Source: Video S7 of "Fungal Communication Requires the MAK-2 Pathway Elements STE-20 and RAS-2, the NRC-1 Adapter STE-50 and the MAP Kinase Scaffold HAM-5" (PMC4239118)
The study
The authors work with the filamentous fungus Neurospora crassa, whose germinating spores (germlings) can attract each other, grow towards each other and fuse. They look for proteins working with the MAK-2 kinase cascade, using proteomics, interaction tests, mutants and live imaging of tagged proteins.

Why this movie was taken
RAS-2, a small Ras-type GTPase, was one of the candidate proteins, and the authors wanted to see where it is in living germlings. Green is GFP fused to RAS-2, a construct the authors report as functional; there is no second marker. Single panel, spinning disc confocal time-lapse. The paper gives a general capture interval of 20 s; the printed clock, apparently min:s, runs from 0 to 24:40.843 over 62 frames, or about 24 s per frame. No scale bar is visible and no scale is stated. The movie was identified from its caption and file order; no label in the frames names the protein.

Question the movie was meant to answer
Where is GFP-RAS-2 in germlings during communication and directed growth, and does its distribution change over time?

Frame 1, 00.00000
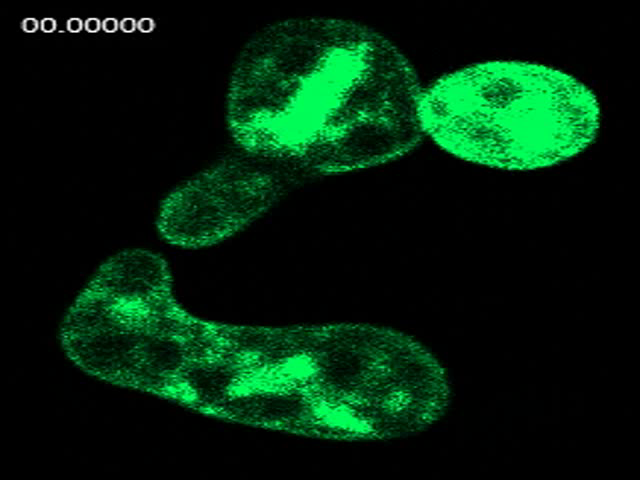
Two Neurospora germlings appear to be homing on each other: the round spore has sent out a short, blunt tube, and its elongated partner bends a protrusion towards it, leaving only a narrow gap between the tips. From other work, such partners take turns signalling: MAK-2 and the SO protein alternate at the two tips about every four minutes (PMC13075794), steering growth until the cells touch, dissolve the intervening walls and fuse. Ras GTPases switch between GDP- and GTP-bound states, and lipid tails usually anchor them to membranes, from where they can feed MAP kinase cascades. The movie asks whether RAS-2 stays put or moves with this dialogue.

At this moment GFP-RAS-2 outlines both germlings in a thin rim, consistent with plasma membrane. The rim of the spore's tube is about twice as bright as that of the partner's facing tip, but it is equally bright around the tube's end and flanks, so neither tip wears a cap. Much more lies inside as irregular bright bodies, including a large bar across the round spore; these may be endomembranes, vacuolar material or accumulated fusion protein, which one marker cannot separate. Dark rounded areas exclude it, probably nuclei or vacuoles. A third cell, probably an ungerminated spore, abuts the round one and is bright almost throughout, so GFP-RAS-2 level or state differs between neighbours. One frame cannot show whether the tips alternate.

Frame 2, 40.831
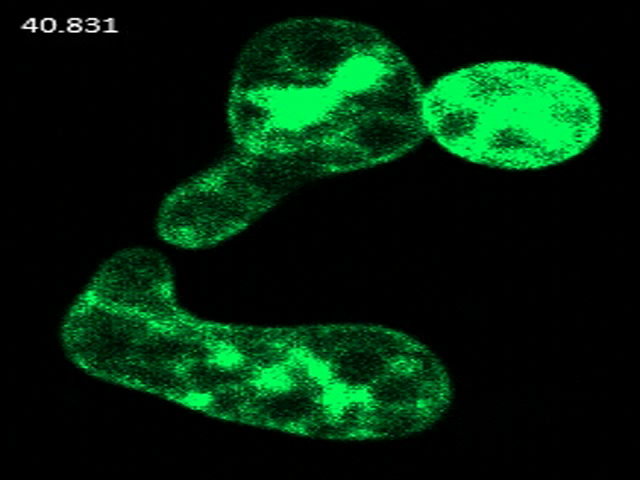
The germlings' internal compartments are rearranging within 40 s, while the cells themselves have barely grown. In the round spore, the large GFP-RAS-2 body has changed from a bar into two joined lobes; in the partner, the bright bodies have shifted and regrouped into smaller patches. Such fluid reshaping makes a rigid protein aggregate less likely and suits soft endomembranes or vacuoles, probably pushed about by cytoskeletal motors and cytoplasmic flow, though bodies moving through the thin optical section would look similar. The dark, excluded areas in the bright neighbouring spore have also moved, so that cell's interior is mobile too.

The thin peripheral rim of GFP-RAS-2 persists, as expected for a membrane-anchored pool. A small spot now lies near the spore's tube tip, and a faint strand crosses the base of the partner's protrusion, but neither facing tip gains a clear cap. The gap remains open, and this interval is too short to test for minutes-long alternation.

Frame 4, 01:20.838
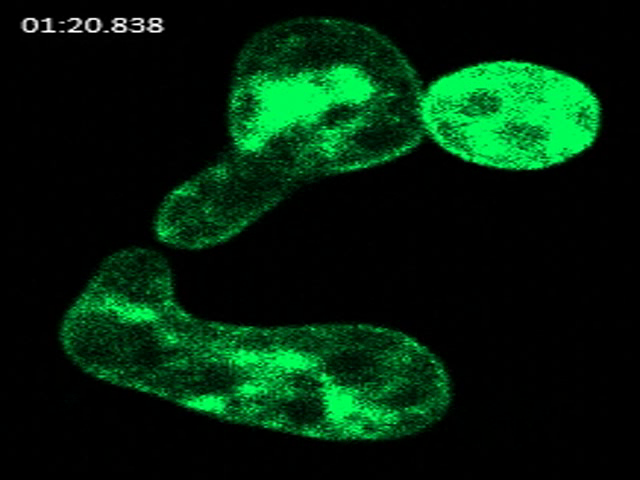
The germlings keep remodelling their interiors, while the tips they would signal through stay nearly still. In the round spore, the two lobes of GFP-RAS-2 draw together into a broader mass that spreads down towards the base of the tube, flowing around dark compartments. In the partner, the strand across the base of the protrusion thickens into a short bar that no longer spans the cell, which argues against a septum and suits mobile endomembrane, or cytoplasm squeezed between vacuoles. Not everything drifts: one patch against the partner's outer flank has held its place, so it may be tethered at the cortex or wedged there.

The spot near the spore's tube tip has gone by 01:00, but at 01:20 a new patch, just as bright, sits at the outer corner of the tip, away from the partner. Spots that come and go around the tip like this suit passing vesicles, or structures crossing the focal plane, better than a signalling cap building up on the facing side. The rim persists around both cells, faintest at the partner's facing tip, and the gap is still open. So far, the large changes in RAS-2 are internal.

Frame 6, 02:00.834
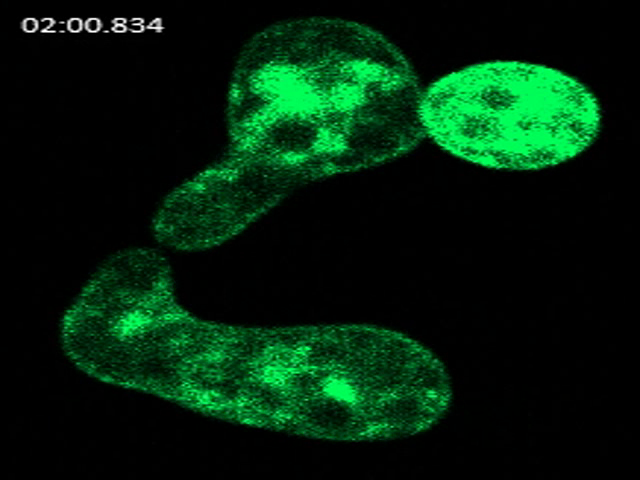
The round spore's interior splits and reorganises around its organelles: the broad GFP-RAS-2 mass parts into two bodies within 20 s, and each then changes shape, the second stretching into smaller linked pieces. A round compartment near the tube base now stands out, with GFP-RAS-2 lining it and then gathering in patches beside and below it. It is probably a nucleus or vacuole; the lining could be membrane around it or just material squeezed against it, and this marker cannot tell which.

In the partner, the bar below the protrusion contracts into a compact patch, while several patches further back become dimmer and more diffuse. The flank patch I thought might be tethered has largely dispersed, so stable anchoring there now looks unlikely.

The patch at the outer corner of the tube tip disperses, and a brief brightening along the tube's flank fades again without becoming a cap. The rim of the tube's facing side has dropped to about half its starting level and now comes close to the partner's. Its flanks and the cytoplasm inside dim as well, so this looks like RAS-2 leaving the whole tube end, or that end leaving focus, rather than a cap being released. The cells have barely advanced, so through two minutes the strongest RAS-2 dynamics remain internal.

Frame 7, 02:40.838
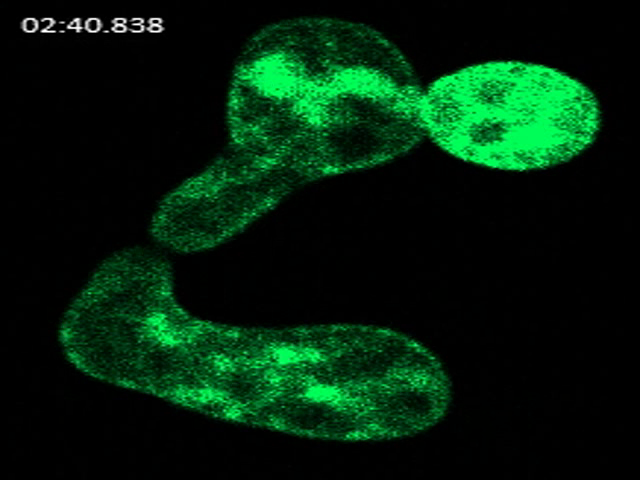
The round spore's internal GFP-RAS-2 pool rejoins: the separate bodies now form one branched band that arches over a large dark compartment, probably a vacuole, and reaches the wall where the bright neighbour abuts. The patches lining the round compartment near the tube base have dispersed, and that compartment is no longer distinct. This favours mobile material squeezed between organelles over a stable RAS-2 coat on one membrane, although the compartment may simply have left the focal plane.

The band's contact with the neighbour does not show that the two cells have fused. The neighbour stays far brighter, whereas an open pore should let mobile protein even out over time; out-of-focus light could also bridge the junction.

In the partner, the patch below the protrusion now lies at the inner side of the bend, and diffuse material further back has condensed again into compact patches. Both facing tips remain dim and uncapped, with almost no advance, so there is still no sign of RAS-2 alternating between them.

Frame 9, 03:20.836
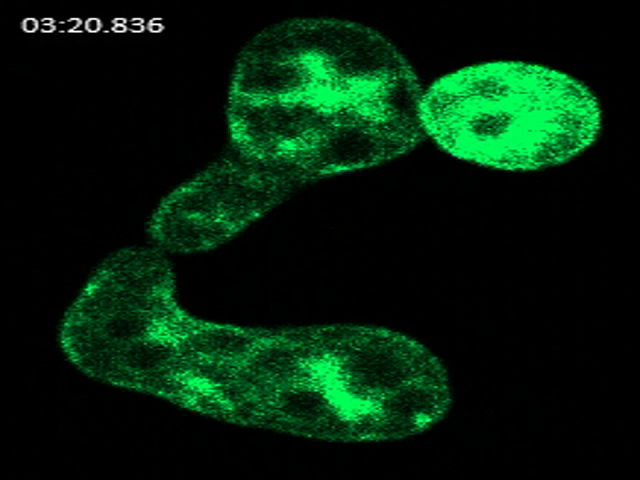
In both germlings, internal GFP-RAS-2 gathers into the spaces between organelles. The round spore's band draws in from the wall beside the bright neighbour and becomes a central, branched mass, and a small dark compartment now sits just inside that contact. The link was therefore transient, which further weakens the case for an open pore between those cells. In the partner, two rear patches move together and join into one oblique bar within 40 s.

These bodies have arms and hollowed edges where rounded dark compartments press against them. That shape suits deformable endomembrane or RAS-2-rich cytoplasm filling gaps between vacuoles or nuclei better than round, RAS-2-filled vacuoles, though the optical section shows only one slice.

Faint streaks appear inside the outer part of the spore's tube, and small spots appear on the partner's outer flank and at its rear end, so they are not specific to the communicating side. The rim persists, both tips remain uncapped and have hardly advanced, and no alternation is visible.

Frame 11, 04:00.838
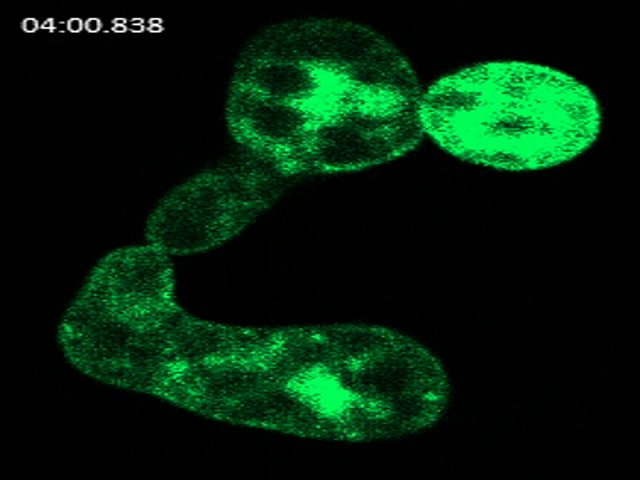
The tips are probably now touching: the GFP-RAS-2 rims of the spore's tube and its partner meet at one edge, where a dim gap lay 40 s ago. The gap has closed mainly because the tube crept forward, by roughly a fifth of its own width since 00:00, while the partner's tip stayed almost still; one marker cannot show whether the walls adhere. The faint signal at the meeting edge is what two apposed membranes would give, so it is not evidence of RAS-2 recruitment or of fusion.

The rim of the partner's facing tip brightens by more than half within the interval and overtakes the tube's, reversing their order at 00:00. The cytoplasm behind it brightens too, as the patch at the bend spreads forward into diffuse material across the protrusion. This is a weak, reciprocal shift between the tips, not a cap, and internal flow or focus could produce it.

Inside the tube, the streaks have faded and a rounded, RAS-2-poor region fills much of the tip, probably a vacuole or nucleus that has moved or come into focus. In the partner, the rear bar shortens within the interval into one compact body, while a strand gathers over a dark compartment at mid-cell.

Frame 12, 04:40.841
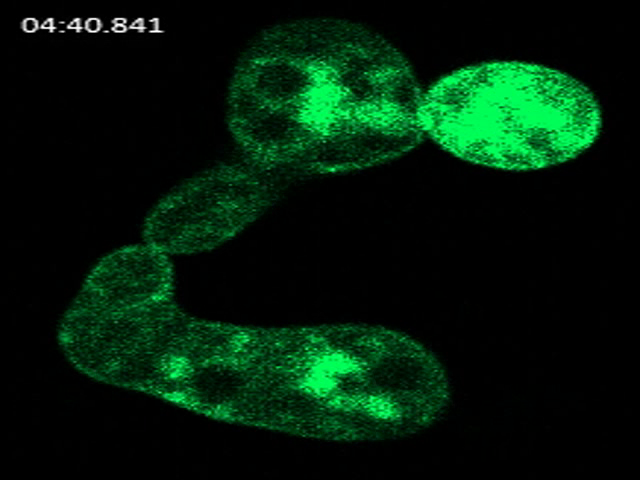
The partner's protrusion is probably being filled by a large vacuole. The diffuse GFP-RAS-2 that had spread across it is gone, and a dim, rounded region now occupies the tip, bounded toward the cell body by a thin, curved line with a small spot at its inner end. That line could be RAS-2 on the vacuole's membrane or cytoplasm squeezed beside it; a new septum is possible, but would have to persist. The earlier advance of RAS-2 toward this tip was therefore temporary.

Further back, the compact body hollows into a C around a small dark compartment, with a separate patch behind it, while the mid-cell strand breaks up and patches line the outer flank. In the round spore, the central mass narrows and an arm again approaches the bright neighbour. The contact looks brighter, but the large intensity difference remains, so an open pore is still unsupported.

The germling tips still meet at one edge, without a RAS-2 cap or clear advance.

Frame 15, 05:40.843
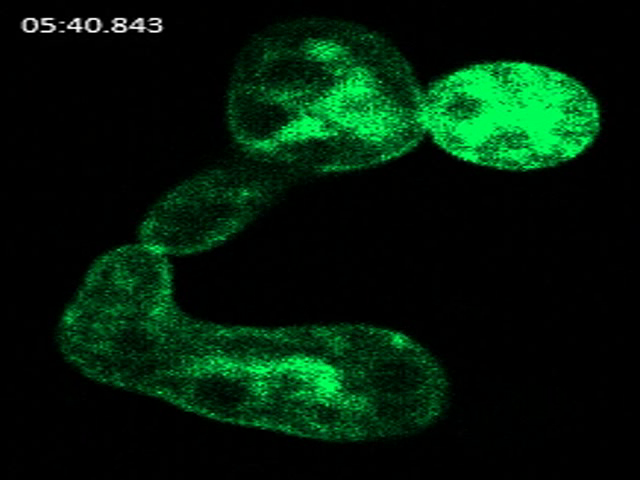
The germlings' tip contact is becoming more distinct: GFP-RAS-2 at the meeting edge brightens gradually into a small patch. Closer apposition of two membranes could explain this, as could local recruitment. It is not yet a cap, and the cells' signals show no sign of mixing through a pore.

In the partner, the curved line across the protrusion disappears within 40 s, which rules out a lasting septum. Mottled RAS-2 signal now extends through the protrusion, so the large vacuole I proposed there has moved, left focus or was never one. Further back, the C-shaped body spreads into a long band arching over dark compartments, as the separate rear patch fades.

In the round spore, an arm reaches the bright neighbour, withdraws within 20 s, and the pool breaks up and then regroups, extending toward the tube base. A dark strip briefly separates it from the junction, and the intensity step persists, again arguing against an open pore with the neighbour.

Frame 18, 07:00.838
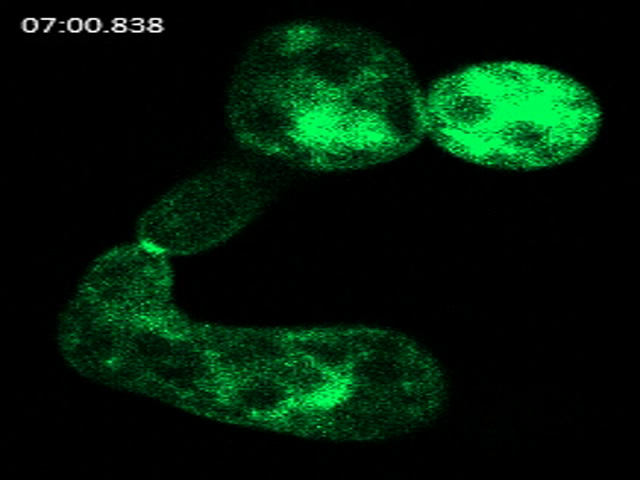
RAS-2 is now concentrating where the two germlings touch. The small patch at the meeting edge is still modest at 06:00, but by 06:40 it has become a distinct short bar, and at 07:00 it is brighter again, about one and a half times the summed brightness of the two nearest rims. Simple apposition of two membranes should give only that sum, so local recruitment or vesicle delivery is now the better reading, although a flattened or folded contact could add signal. In other studies of Neurospora, MAK-2 and its scaffold HAM-5 gather at the contact once cells touch (PMC4238974); SO does so in one study (PMC13075794) but was not seen there in another (PMC4238974). In mating fission yeast, Ras1 is enriched at the conjugation site (PMC9845910). RAS-2 could therefore be joining a fusion-site assembly. Which cell supplies it is unresolved, and no pore or mixing is visible.

Internal pools keep flowing: the partner's band contracts into a compact body, then spreads obliquely, as diffuse material collects at the bend. The round spore's pool reaches the bright neighbour's junction, then withdraws behind a dark compartment, leaving the intensity step intact.

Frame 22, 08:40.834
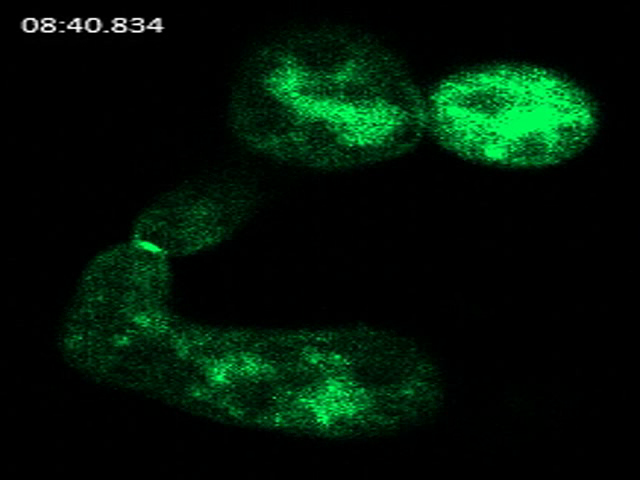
The germlings now hold a stable RAS-2 assembly at their contact. The bar persists in every frame for 100 s, while internal bodies reshape every 20 s. Its core reaches the display limit, so further gain or small dips in brightness cannot be read there. It ends compact and sharply edged, even as the peripheral rims fade at 08:40; all three cell outlines shrink slightly in that frame, which points to a focus shift. That contrast strengthens the case for local retention or continued delivery over simple membrane overlap. A shared contact that stays occupied also differs from the alternation expected of tips still signalling across a gap. It does not break in the middle, so no pore opening is visible.

Behind the contact, diffuse RAS-2 gathers inside the spore's tube by 08:40, but a darker zone separates part of it from the bar, so it need not be the supply. The round spore's pool splits around dark compartments, then rejoins as an oblique band. The partner's rear body becomes ragged as a second patch gathers at mid-cell. The neighbour's junction dims together with the focus shift, so that change says nothing about exchange.

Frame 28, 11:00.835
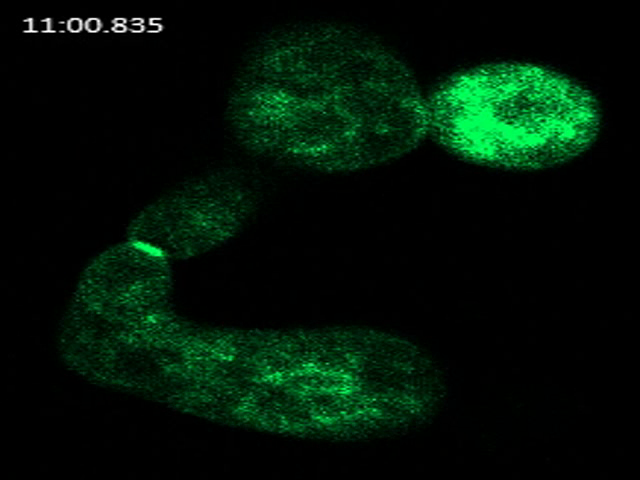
The germlings keep RAS-2 concentrated at their contact while their large internal pools disperse. The bar is present throughout these 140 s and ends modestly longer, covering about two thirds of a joined face that is itself widening, so the adhered area, and the part holding RAS-2, are probably both extending. It has no central break, and the tubes behind it stay dim, giving no sign of a pore.

The two germlings lose their pools differently. The round spore's oblique band shrinks by 09:20 and is mostly diffuse by 10:00, and the cell's mean signal falls by about a third, while the partner and the bright neighbour hold theirs. Bleaching or even mixing within the visible slice would not do that, so most of this pool has probably moved out of focus or spread through the cell's depth. The partner's bodies last until about 09:40, then spread out, regrouping only weakly as arcs around a mid-cell compartment by 11:00; its mean signal stays level, so there the material has probably mixed into the surrounding cytoplasm. Whether either pool feeds the contact is unknown, since the bar was bright before they dispersed.

The bright neighbour's dark compartment shifts and the junction with the round spore brightens modestly, but the spore's interior does not brighten, so exchange remains unsupported.

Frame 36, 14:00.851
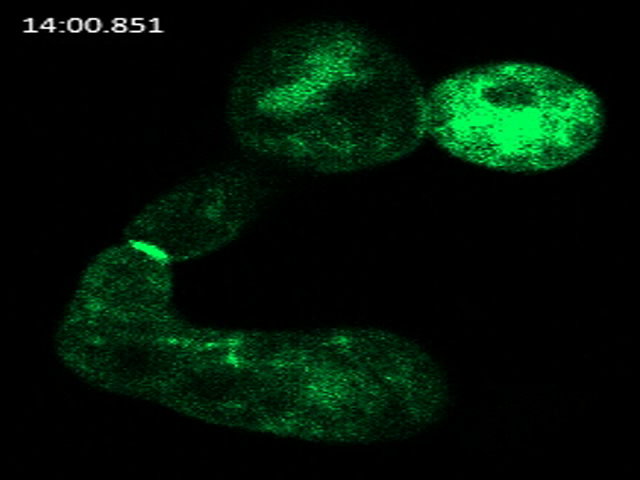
The germlings finish extending their RAS-2-rich contact: the bar lengthens by about a quarter up to 12:40, covers most of the shared face, and then holds its length to 14:00, with its core at the display limit in every frame. The face they share is now over one and a half times as wide as when the tips first met, so the cells are still growing together there, though they move little otherwise. This suits recruitment, or retention over a widening adhesion zone, as the tips probably switch from growth to preparing the walls for fusion. The bar stays unbroken and the spore's tube remains dimmer than the partner's protrusion, so there is still no sign of a pore.

The round spore's internal pool was not used up when it dispersed. It regathers as patches by 12:40, forms an oblique band around a dark compartment by 13:40, and lies across the cell at a different angle 20 s later. The bar has stopped lengthening by then but does not shrink as the pool returns, so no exchange between the two is visible, although saturation would hide a small one. In the partner, a patch inside the bend brightens near 13:00, stretches along the inner flank, then breaks into spots, while the rear stays diffuse.

The bright neighbour's dark compartment shifts, but its intensity step with the round spore persists.

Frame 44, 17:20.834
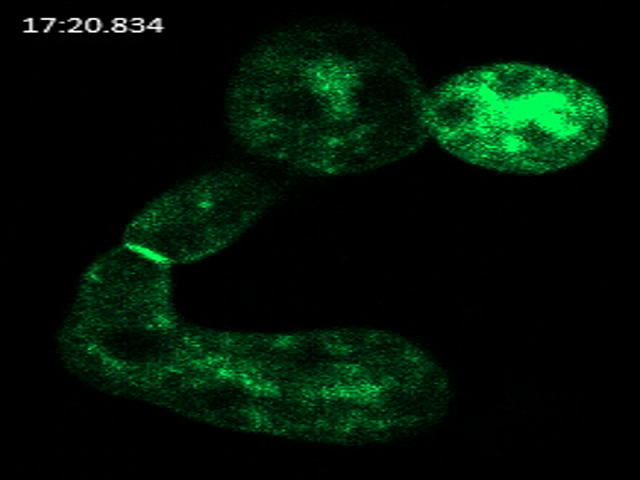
The germlings' contact is maturing from a thick RAS-2 bar into a thin plate across the whole shared face. The bar is still thick at 14:40, then narrows and lengthens slightly, and by 17:00 it is a fine, straight line reaching both edges. Its total signal falls by about a fifth meanwhile, so simple spreading along the face is not enough: RAS-2 is probably starting to leave as contact growth ends, or the membranes are flattening together as the wall between them thins. A changing tilt or focus could also slim it. The line stays unbroken. The spore's tube and the partner's protrusion are now closer in brightness, so that difference no longer argues against a pore, but similar levels do not show mixing either.

Small RAS-2 spots appear inside the spore's tube from 14:40, and one stays visible for at least 80 s. They are probably vesicles or endosomes, but where they come from is unseen. A round RAS-2-poor compartment, probably a vacuole, stays at the partner's bend while nearby material rearranges. In the bright neighbour, one dark compartment moves away from the junction by 15:40; by 17:00 several others indent its pool into a branched body. Its intensity step with the round spore remains.

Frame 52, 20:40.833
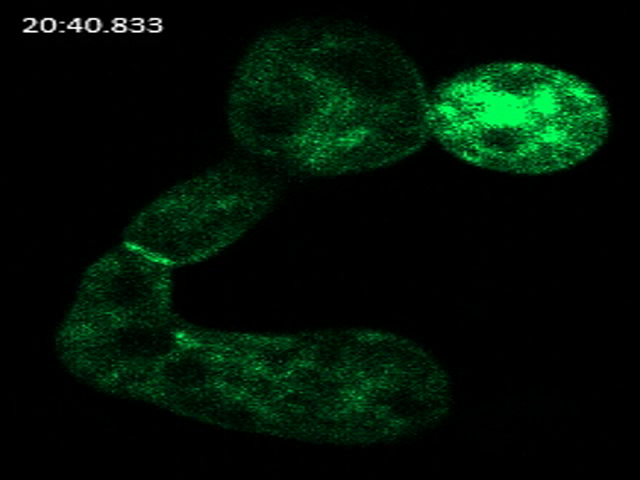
The germlings are losing RAS-2 from their contact while the two cells stay joined, and the middle of the plate loses most. At 17:40 the middle is the brightest part. The plate is uneven by 18:40, fainter toward its outer edge; by 19:00 the middle has also dropped below the inner edge, and by 20:40 the line is slightly bowed, with its middle at less than half its earlier strength and weaker than both edges. The cell interiors barely fade over the same time, so bleaching is an unlikely cause; RAS-2 is probably dispersing as the assembly finishes its work. The weak middle could be an early opening, though a tilting membrane could mimic it, and no organelle is seen crossing.

A bright RAS-2 spot appears on the outer flank of the spore's tube at 18:00. A spot there is closest to the contact at 18:40, then lies progressively further back along the flank until about 19:40. If these are one structure, it may be an endosome leaving the contact region, but no link to the plate is seen. In the partner, a streak of RAS-2 runs along the inner flank from the bend toward the contact at 18:00, then breaks up, and a rounded dark compartment settles behind the contact from 19:00, beside the one at the bend. The bright neighbour's pool sends an arm to its junction by 19:20, yet the intensity step holds.

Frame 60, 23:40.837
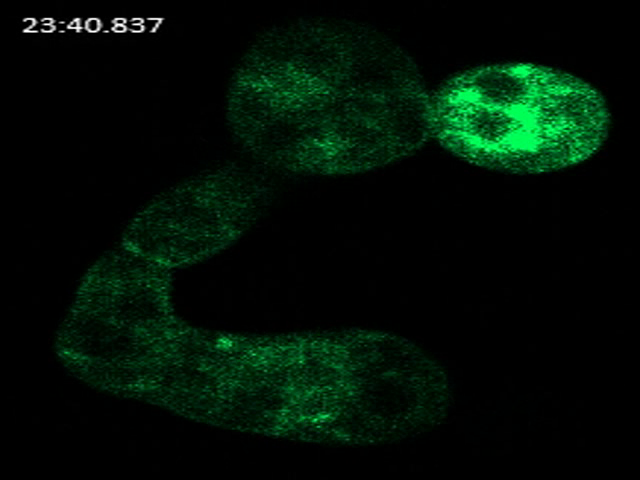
The germlings have lost most of the RAS-2 plate at their contact, and its middle goes before its edges. The weak middle persists from 21:00 to 21:40, partly refills as a continuous line at 22:00, and weakens again from 23:00; by 23:40 two edge remnants stand out with only a faint line between them. The refilling means that no wide, stable opening had formed by 22:00. RAS-2 is probably leaving as the fusion-site assembly is dismantled. In the same study's HAM-5 movie the contact plate likewise splits into two edge spots before vanishing, and the chitin synthase regulator CSR-3 forms an expanding ring around the developing pore (PMC12561907), which in a thin slice would look like two spots. A pore starting to open here would fit that pattern. However, the edges also carry the adjoining rims, the membrane may be tilting or leaving focus, and no organelle is seen crossing. The germlings' rims also dim, though the contact loses far more.

In the partner, patches line the inner flank just behind the contact at 22:40 and 23:20, then disperse; they could be RAS-2 being taken inward, but their origin is unseen. The bright neighbour's pool keeps deforming around moving dark compartments, with no equalisation with the round spore.

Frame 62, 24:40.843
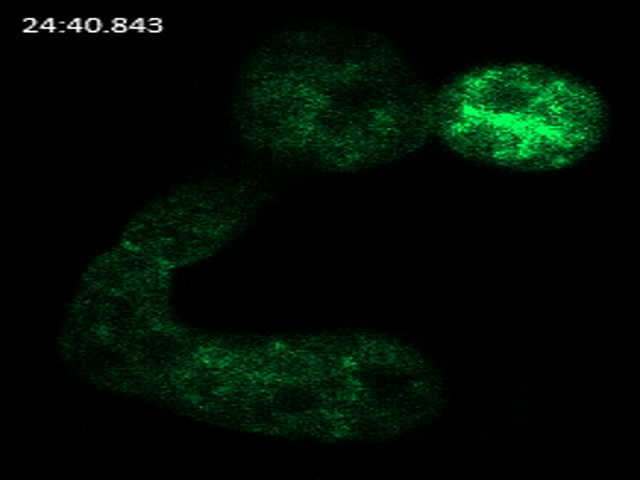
The germlings end the movie joined, with only a trace of RAS-2 left at their contact. At 24:00 a faint line still crosses the middle, weaker than at 23:40, so some RAS-2-bearing membrane probably remains there; by 24:40 the middle can hardly be told from the cytoplasm and only the two edge remnants stand out. The outlines of all three cells blur or fade in that last frame, so a focus shift probably exaggerates the final loss. A pore remains possible, but no organelle is seen crossing and nothing shows the contents mixing.

In the partner, the inner-flank spot vanishes by 24:00, and dark compartments at the bend blur by 24:40, so the interior remains mobile or is leaving focus. The bright neighbour's pool is squeezed into an oblique band between dark compartments, still without equalisation.

Overall, RAS-2 built no tip cap before contact, then accumulated at the shared face for many minutes and dispersed, from the middle first. This fits a role around adhesion or fusion preparation, but its localisation cannot show RAS-2 activity or completed fusion.

